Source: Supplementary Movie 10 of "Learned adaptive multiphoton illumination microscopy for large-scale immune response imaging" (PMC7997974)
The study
The authors built a two-photon method that adjusts laser power at each point according to the sample's shape, and used it to film immune cells in popliteal lymph nodes of living, anaesthetised mice after a model vaccination.

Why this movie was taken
It shows a whole-node view about 5 h after footpad immunization with ovalbumin (antigen) and LPS (adjuvant). Yellow (XCR1) is Venus in type I conventional dendritic cells of XCR1-Venus mice; cyan (OT1) is transferred, labelled CD8 T cells specific for ovalbumin; blue is second harmonic signal from collagen fibres at the node's surface. Orange-red signal is not identified by the labels. The large panel is an XY view; the strips at right and below are side views (YZ and XZ). Data were acquired only to about 300 µm below the surface, so deeper regions are dark. Objects look stretched along Z because resolution is poorer there. The printed clock runs from 0 to 79 min over 7 frames. Scale bar 200 µm.

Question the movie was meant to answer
How are dendritic cells and T cells distributed across the node, and does their arrangement or movement change during the recording?

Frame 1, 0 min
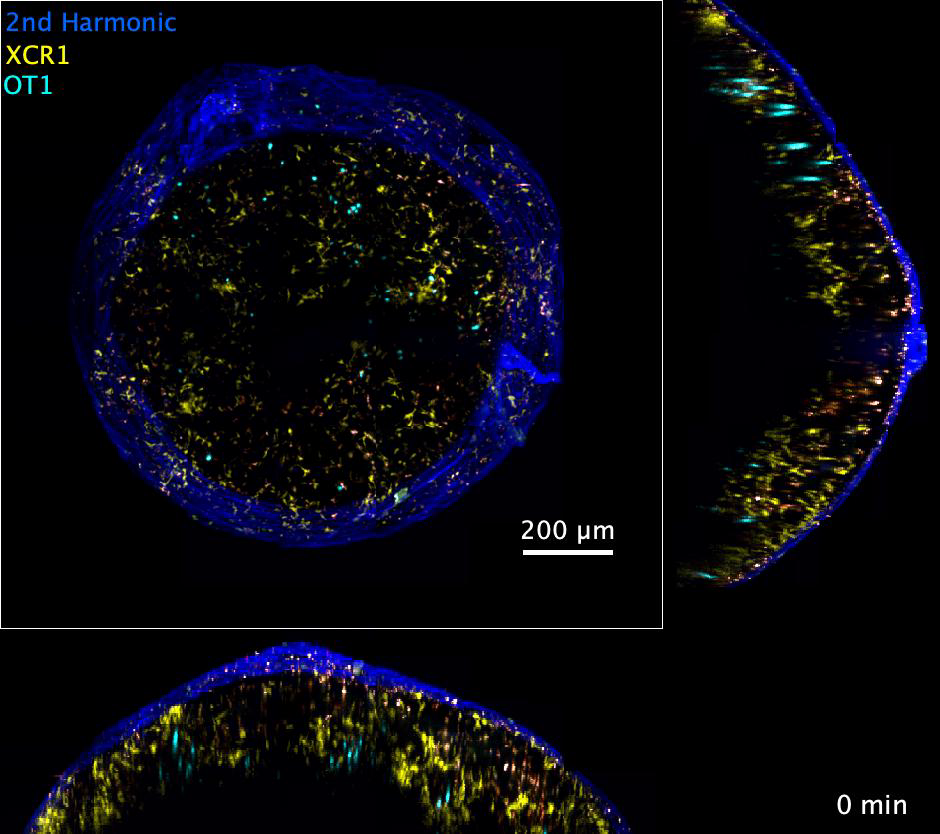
The popliteal lymph node is set up here to bring rare, antigen-specific CD8 T cells into contact with dendritic cells. Antigen drains from the footpad in lymph, while naive T cells enter from blood and crawl through the T zone. XCR1+ cDC1s are specialised for cross-presenting antigens such as ovalbumin on MHC I. LPS promotes their maturation, and in other work T cells that find their peptide slow down and cluster on them. The experiment asks whether this search reorganises the cells about 5 h after immunization.

At this point the cDC1s form a broad but uneven network under the collagen capsule, many of them branched, with local dense patches. The OT-I cells are far sparser and mostly compact. In the side views they lie among the cDC1s, below the capsule rather than against it. Several sit beside cDC1 patches and a few group together, but one time point cannot separate stable, antigen-driven contacts from passing encounters. The unlabelled orange-red signal is concentrated near the capsule and could include autofluorescent macrophages, though that is a guess. The dark core probably reflects the depth limit, so it does not show that cells are absent there.

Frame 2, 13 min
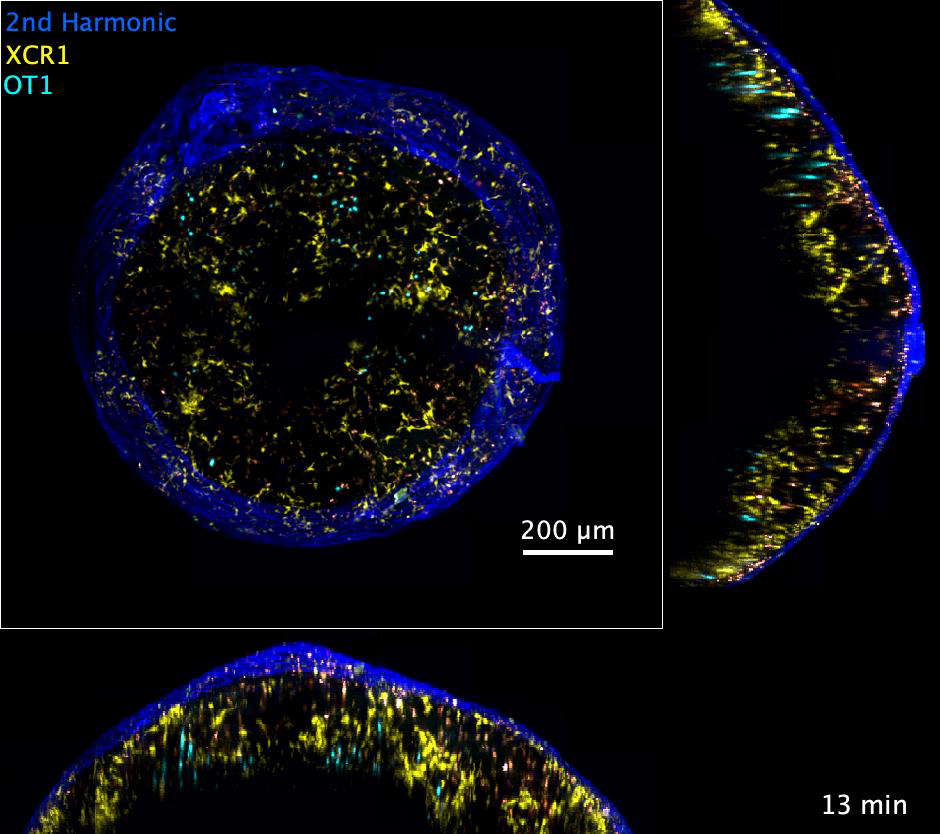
Over these 13 minutes many OT-I cells rearrange locally while the cDC1 network keeps its layout, as expected if motile T cells are searching a more slowly changing scaffold of antigen-presenting cells. The main cDC1 patches stay where they were, but the OT-I pattern among them differs: the small group in the upper T-cell-containing region is still there but looser, some cells are no longer seen at their earlier positions, and others appear elsewhere. T cells in other nodes crawl at more than 10 µm/min on average (PMC4865483), so a freely searching cell should usually leave its spot or the optical plane between frames. Some do not: the signals near the right capsule, near the lower left capsule and just inside the upper capsule are found again within about 20 µm. These could be cells held in place, or simply reflect exchange of passing cells.

The cDC1s look brighter and more numerous almost everywhere, probably from changed illumination or a slight focal shift; 13 minutes is too short to infer recruitment or maturation. Almost all OT-I cells remain below the capsule, though one bright signal now lies over the upper capsule band, and there is no node-wide redistribution.

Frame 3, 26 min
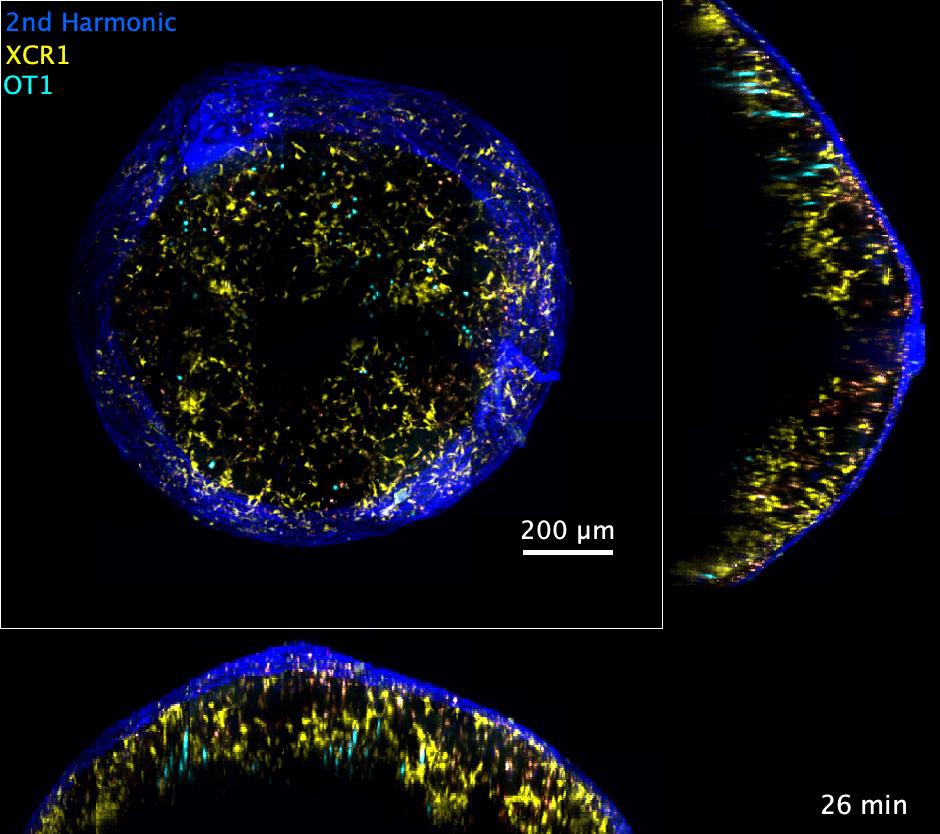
The OT-I cells keep rearranging locally, but not all to the same degree, which suggests a mix of searching and held cells. The upper group has thinned from a compact cluster to a few separated cells, which argues against one stable T-cell cluster there. Meanwhile, several OT-I cells now gather along the inner edge of the dense cDC1 patch on the right side of the node, where they were more scattered before. This could be attraction or slowing on antigen-bearing cDC1s, or chance traffic. By contrast, isolated OT-I-channel signals near the lower capsule hold their positions across both frames. They may be arrested T cells, though the larger one could be a doublet or an autofluorescent cell.

The main cDC1 patches stay put, so the scaffold is stable on this timescale. The cDC1s near the right and lower capsule look brighter, but collagen brightens there too, pointing to illumination rather than recruitment. OT-I cells show no node-wide shift.

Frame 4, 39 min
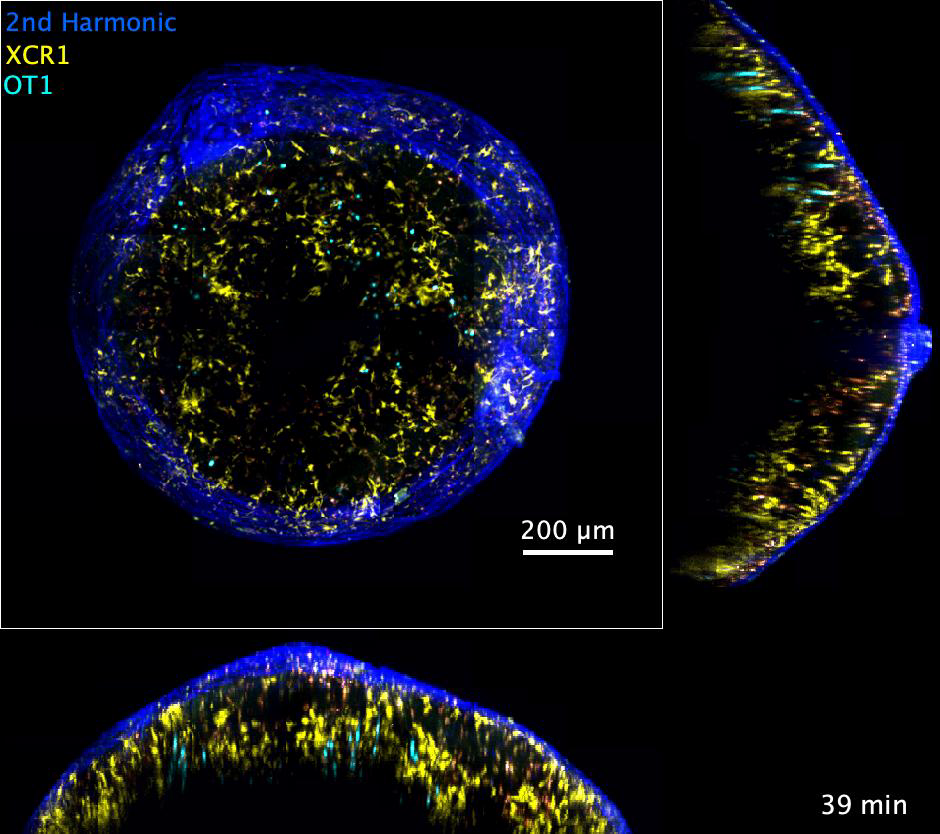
The OT-I cells keep exchanging positions within the same neighbourhoods while a sizeable share stays put, which suggests local search with repeated holding rather than collective migration. Roughly half of the signals seen 13 minutes ago have one within 10 µm now. A T cell wandering at the motility measured in other nodes (about 68 µm²/min, PMC6579912) would typically be some 60 µm away, so many of these cells are probably slowed or confined. Around the dense cDC1 patch toward the right capsule, OT-I cells lie along its inner edge, where they have become slightly more numerous, and at its outer margin, and one signal inside the patch has stayed within about 20 µm since 13 min. The loose upper group has spread further among branched cDC1s.

A signal touching a cDC1 below the dark core has been at nearly the same place in every frame since 0 min, as has the isolated signal near the lower left capsule. Both fit arrest, though replacement by another cell is possible. Another signal I described as held near the lower capsule has now faded or left view, weakening that part of the earlier reading.

The cDC1 scaffold keeps its layout; its brightening follows image-tile borders, so it is not evidence of recruitment. Almost all OT-I cells remain below the capsule.

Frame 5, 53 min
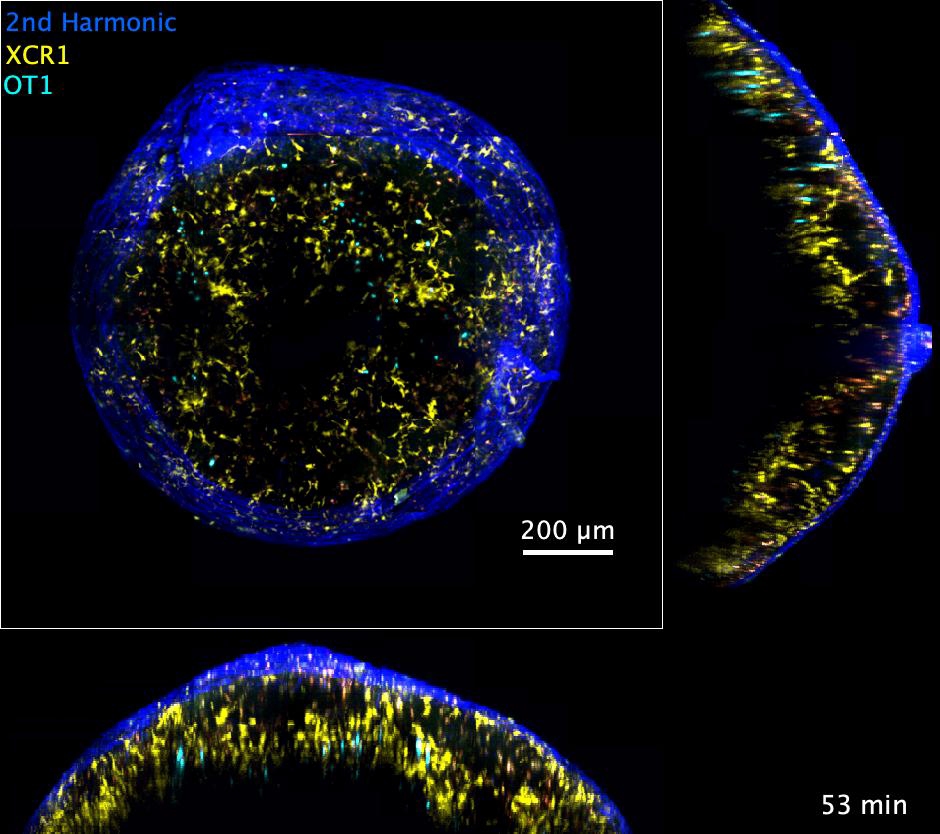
The OT-I cells divide into two behaviours, and staying put is not rare: about half the signals seen at 39 min have one within 10 µm now, while the rest have moved, left or been replaced. The cell touching a cDC1 below the dark core and the signal near the lower left capsule have kept their places since the first frame, as has an OT-I cell just inside the upper capsule. A bright signal, probably two or more cells, near the right capsule has stayed within about 25 µm over the same 53 minutes. Such long holds fit arrest, probably on cDC1s where they touch, although resting without antigen or replacement by another cell remains possible.

Elsewhere turnover continues. The upper group is now a loose scatter among cDC1s. OT-I cells now line the inner side of the left cDC1 patch, about five where one or two were visible before; some may have been too dim to see earlier, but arrivals are likely too. By the dense right patch, cells have thinned at both the inner edge and the outer margin, although one signal inside the patch and two beside its inner edge are still close to where they were, so association there survives for a few cells rather than for the whole group.

The cDC1 patches remain in place. Dimming of both cDC1s and collagen near the right capsule reverses the earlier brightening, supporting an illumination effect. OT-I cells show no node-wide shift.

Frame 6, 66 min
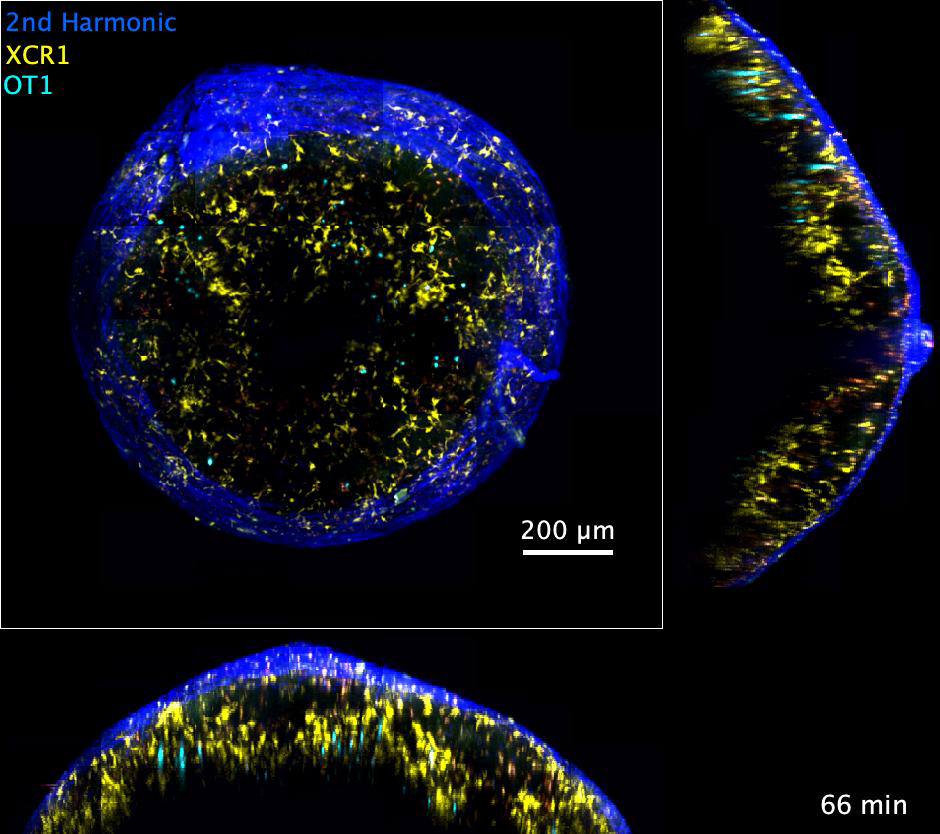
The antigen-presenting scaffold itself now changes in one place: between the left cDC1 patch and the nearby capsule, cDC1s that were scattered bodies now form a dense strand with long processes running toward the patch. The cDC1 area there has nearly doubled in 13 minutes while the patch itself and the cells on its other side have not brightened, so a general rise in illumination does not explain it. The cDC1s have probably moved together or spread processes, although a small local focal shift could bring deeper cells into view. OT-I cells still line the inner side of this patch, but nothing here shows which population draws the other.

The OT-I cells continue to combine local search with long holds. The cell on a cDC1 below the dark core, the cell inside the upper capsule and the signal near the lower left capsule have each kept their place for 66 minutes. In other nodes, T cells without their antigen made only very brief dendritic-cell encounters (PMC2700268), so arrest is likely here, though replacement remains possible.

The bright OT-I signal near the right capsule, held until 53 min, is gone, so a hold of that length can still end. Between the dark core and the right capsule, where one small OT-I cell lay before, three now sit close together in a gap with few visible cDC1s. The two newcomers could have come from that released group, roughly 50 to 90 µm away, but they were not tracked. They may share a path or meet XCR1-negative dendritic cells, which are unlabelled here. At the dense right patch, the signals beside its inner edge are fainter but in place, and one cell now lies at the outer margin.

The other cDC1 patches keep their layout, and the side views show no node-wide OT-I shift.

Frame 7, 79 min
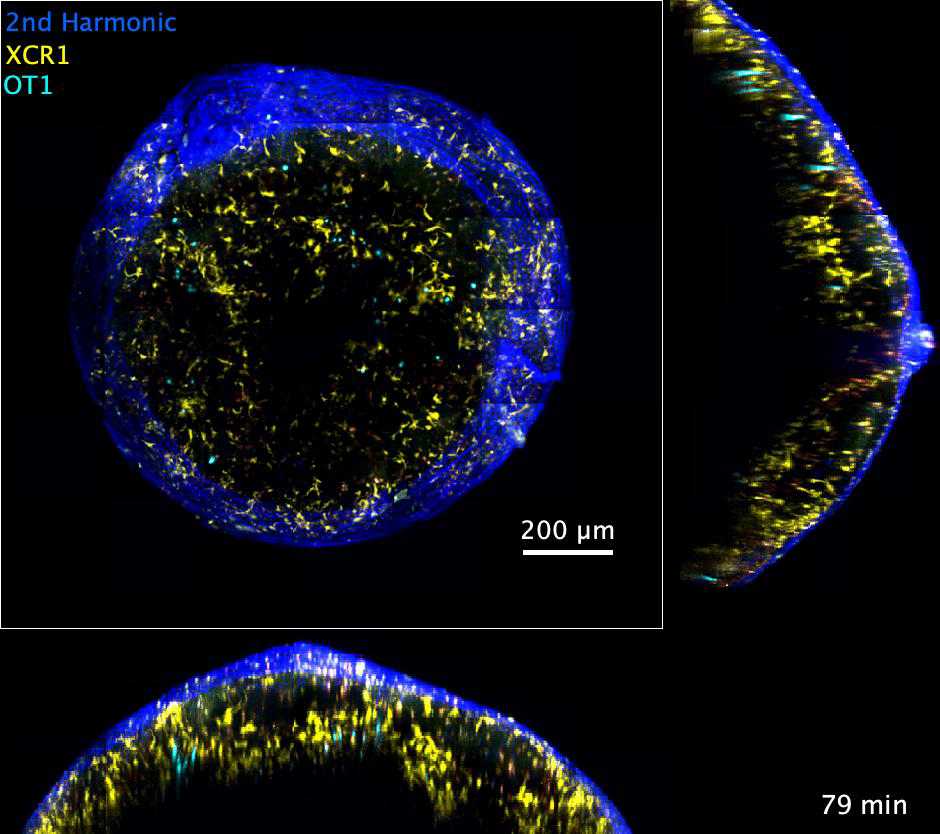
The OT-I cells end the recording still mixing local search with long holds, without collecting in one place. The cell on a cDC1 below the dark core, the cell inside the upper capsule and the signal near the lower left capsule have kept their places in every frame for 79 minutes, strengthening the case for arrest without proving antigen recognition.

In the cDC1-poor gap, the two newcomers have left or moved out of view, while the cell that was there first has held its spot since 53 min. The upper cells now form a loose string among branched cDC1s. Their original site is nearly empty, but the wider area holds about as many cells as before, so the group has dispersed locally rather than been replenished. At the right patch, one signal within it has stayed within about 20 µm since 13 min and another now appears at its edge, consistent with both retention and exchange.

The cDC1 strand beside the left patch persists, and OT-I cells still lie along that patch's inner side. Elsewhere the patches look thinner but keep their layout, probably an illumination or focal change. In another CD8 response, contact times with dendritic cells varied widely at 6 h and prolonged contacts became frequent only by 18 to 24 h (PMC2700268). The mixture here fits such an early stage, but these 79 minutes do not show a transition to stable contacts.

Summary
A lymph node lets rare antigen-specific T cells scan dendritic cells. cDC1s are known to cross-present antigens such as ovalbumin to CD8 T cells, and LPS promotes their maturation. Here, about 5 h after immunization, branched cDC1s formed a broad network with dense patches beneath the collagen capsule. The patches largely kept their layout from 0 to 79 min, although individual cDC1s moved or changed shape within it, and between 53 and 66 min scattered cDC1s beside the left patch became a dense strand that persisted. The sparse OT-I cells lay among the cDC1s. Many rearranged locally: a compact upper group at 0 min loosened and dispersed, leaving its original site nearly empty by 79 min, and from 53 min OT-I cells lined the inner side of the left patch. Others stayed put. From frame to frame, roughly a quarter to a half of OT-I signals had one within 10 µm of the old place, against about 5% expected by chance. One touching a cDC1 below the dark core, one inside the upper capsule and one near the lower left capsule held their sites in every frame; a bright signal near the right capsule held until 53 min and was gone at 66 min. This probably reflects searching alongside retention, although replacement by other cells could mimic a hold. Most cDC1 brightness changes probably reflect imaging, since several followed tile borders or matched collagen.

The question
The movie answers this partly. Within the imaged depth, cDC1s are widespread but patchy. OT-I cells are sparse, lie almost entirely below the capsule and are largely missing from the shallowest cDC1 layer, and about two thirds to four fifths of clear signals are in the upper half of the node. Comparing 0 with 79 min shows no node-wide reorganisation: the cDC1 patches remain, one cDC1 strand forms locally, and OT-I cells change position within neighbourhoods or hold. Frames 13 min apart cannot give reliable tracks, speeds or contact durations, and the unimaged core prevents a whole-node census. A cleared node without immunization (Supplementary Movie 7) also shows widespread XCR1+ cells, so a broad network by itself is not evidence of a response. This movie has no antigen-free comparison, so neither distribution nor holding can be attributed to ovalbumin or LPS.

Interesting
1. OT-I cells favour the upper half although cDC1s populate both halves. cDC1 presence alone may not set T-cell position; entry vessels, chemokines or stromal paths could contribute. The bias is clearest at the start and less so later, when visible cDC1s also become weighted toward the upper half, probably through imaging. Its cause is unknown. Companion Movies 9 and 11 label high endothelial venules and other transferred T cells; measuring distance to venules for each T-cell type would test this.

2. cDC1s beside the left patch draw into a dense strand within 13 minutes, with OT-I cells along the same patch's inner side. Dendritic cells might gather around engaged T cells, follow an inflammatory cue, or merely come into focus. Confidence is moderate for the change and low for its cause. Companion Movie 11 is described as showing dendritic-cell clustering at 5 h, which makes movement plausible. Film this region in full depth at about 1 min intervals, with and without ovalbumin.

3. Held OT-I signals coexist with mobile neighbours, and only some holds visibly touch a cDC1. Cells may differ in antigen encounter, or may contact XCR1-negative cells. Confidence is fairly high that holding exceeds chance, low for the cause. Film at about 30 s intervals with a calcium reporter, an all-DC label, MHC I blockade and antigen-free controls.

